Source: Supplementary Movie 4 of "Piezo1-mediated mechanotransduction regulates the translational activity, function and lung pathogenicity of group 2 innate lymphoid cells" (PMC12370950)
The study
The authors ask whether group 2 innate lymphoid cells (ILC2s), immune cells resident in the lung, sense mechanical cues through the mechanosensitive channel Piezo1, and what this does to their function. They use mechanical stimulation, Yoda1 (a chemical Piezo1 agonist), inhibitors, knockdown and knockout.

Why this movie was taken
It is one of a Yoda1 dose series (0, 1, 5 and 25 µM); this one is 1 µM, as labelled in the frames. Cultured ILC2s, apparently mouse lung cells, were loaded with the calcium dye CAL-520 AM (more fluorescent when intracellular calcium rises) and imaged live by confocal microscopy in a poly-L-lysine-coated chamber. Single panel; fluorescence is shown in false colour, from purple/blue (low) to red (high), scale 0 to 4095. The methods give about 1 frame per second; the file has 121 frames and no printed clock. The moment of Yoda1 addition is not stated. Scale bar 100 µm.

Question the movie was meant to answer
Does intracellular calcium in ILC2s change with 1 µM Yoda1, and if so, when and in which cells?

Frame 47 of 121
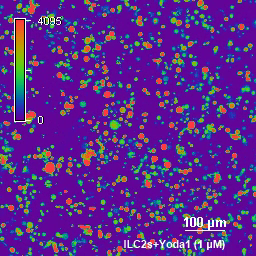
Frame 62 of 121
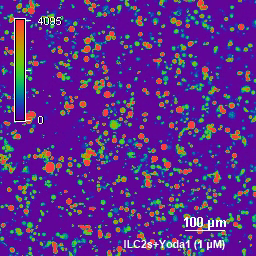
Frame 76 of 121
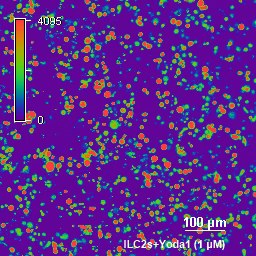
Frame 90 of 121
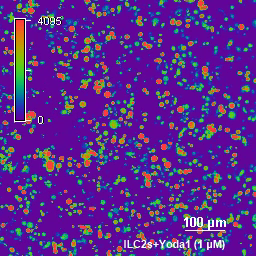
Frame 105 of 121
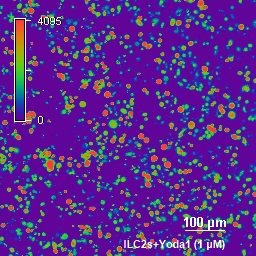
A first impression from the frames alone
Slow calcium creep turning into a fast climb, then partial recovery to a new level, in one clean isolated cell. Seen: the cell stays in the lower third of the CAL-520 scale while neighbours within a few tens of µm are saturated. It creeps up from about frame 45, climbs steeply around frames 56-62, holds near the top, and eases to upper-mid by about frames 86-96. It touches no other cell, so overlap or contact cannot easily explain this. Inference: a steady, Yoda1-like leak should give a decelerating rise, whereas an accelerating one implies positive feedback or a threshold. Candidates are calcium-induced release from stores, pump saturation, or recruitment of a second channel. The nonlinear dye response can distort the curve but should flatten it near the top, not steepen it.

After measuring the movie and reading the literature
Slow calcium creep, then a late jump
In one isolated lung immune cell given a low dose of a Piezo1-opening drug, calcium crept up for about 40 frames (about 40 seconds if the stated rate holds), then jumped within about 8 frames and settled at a higher level; a few other cells in the same field also rose late and faster as they went, but the movie cannot show why.

What cannot be tested comes first: nothing in this movie blocks stores, store-operated entry or pumps, so the mechanism is open. I also could not display Fig S1g/h, only its legend.

The observation is real in the one cell described. Its signal starts near 0.21 of full scale, creeps to 0.32 by frame 45 and 0.45 by 55, climbs to 0.96 by 63, then eases to 0.66 near frame 101 and 0.72 at the end. The creep starts with the addition at frames 8-12 rather than at 45; frame 45 is where it steepens. The top is near the display ceiling. Position and outline are stable, nothing touches it, and 81 non-responders barely change across the jump. A saturating rise does not fit, growth does, and dye correction does not remove the acceleration.

How unusual is it? My first test found 1 of 106 responders, but it was tuned to this cell and its mask hid another. A broader screen finds late two-speed rises in 13 of 111 responders at 1 uM, 4 of 146 and 1 of 87 in the two 5 uM movies, and 1 of 59 at 25 uM, the last a moving particle. Some of the 13 are noisy or touching, and most of the 5 uM hits were not inspected. Vehicle and BAPTA fields give none, having essentially no responders. Late acceleration is therefore a minority behaviour of this 1 uM field; this cell is its cleanest steep example. One field per dose prevents a firm dose claim.

Two results weaken a fixed-threshold reading. Cell (y243,x73) stayed flat until about frame 56-60, then jumped almost as steeply, so a long creep is not required. And the signal level where fast phases begin varies widely, 0.13-0.42, with this cell above that at 0.46; uneven dye loading could contribute.

I favour, at about 45%, a weak Piezo1 entry joined later by a calcium-dependent process. An independent late opening is close behind at about 38%. Acceleration does rule out a single constant leak with linear clearance, but saturating pumps or buffers would also accelerate, so positive feedback is not shown.

The paper plots a mean trace and does not discuss cell timing in the text read. The nearest study opened, in endometrial stem cells, reports an early and a delayed Yoda1 component, the second removed by 2-APB. What is left as new is a single-cell, low-dose ILC2 example. The next test is 1 uM Yoda1 with store-operated entry blocked, on unclipped single-cell data.

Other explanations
1) Independent late event in the cell (tension change opening Yoda1-sensitised Piezo1, or spontaneous signalling) on top of a weak leak: about 38%, raised by the flat-then-jump cell (243,73). Against: smooth acceleration over frames 46-60; almost no rises in vehicle (1 of 197). 2) Pump or buffer saturation at constant influx: inside the best explanation, but needs no true positive feedback, so acceleration does not prove feedback. 3) Late or patchy drug arrival, or slow drug binding: about 9%. Against: creep began at addition and 5 of 8 nearest objects rose steepest at frames 18-31. 4) Damaged or dying cell: about 6%. Against: stable outline, signal holds and edges up from 0.66 to 0.72. 5) Focus, motion, overlap or gain artefact: about 2%.

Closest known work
Nearest, opened: PMC8998223 (passages): Yoda1 gives a two-component calcium entry in human endometrial stem cells; 5 uM 2-APB spares the first and suppresses the second, delayed one, attributed to store-operated entry; no rise in calcium-free medium. Same: Yoda1, early and delayed entry. Differs: adherent stem cells, 10 uM, averages of 13-19 cells. Left as new: only the single-cell creep-then-upstroke in ILC2s at 1 uM. PMC9861983 (passages): Yoda1 transients of variable shape in individual trigeminal cells. PMC12384225 (passages): varying Piezo1 agonist response among red cells. PMC7313462 and PMC8346046 (opened, no relevant kinetics by keyword). PMC3776162 (not opened): T-cell calcium model, abstract only.

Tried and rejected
My first draft called this cell almost unique (1 of 106). That test used thresholds chosen after seeing the cell and a mask that hid (243,73), which a check had listed; checks corrected it. Saturating and linear fits rejected. Focus or gain step and shared triggering rejected: the two other cells steepest at frames 55-65 are 100 px or more away and slow. Dye nonlinearity rejected. 25 uM lookalike is a moving particle. A check crashed after the main movie and was redone. Loose particles around the target vanish at addition, so only its core was used. Limits: compressed colour video in about 2x2-pixel blocks, clipped top, assumed linear display.

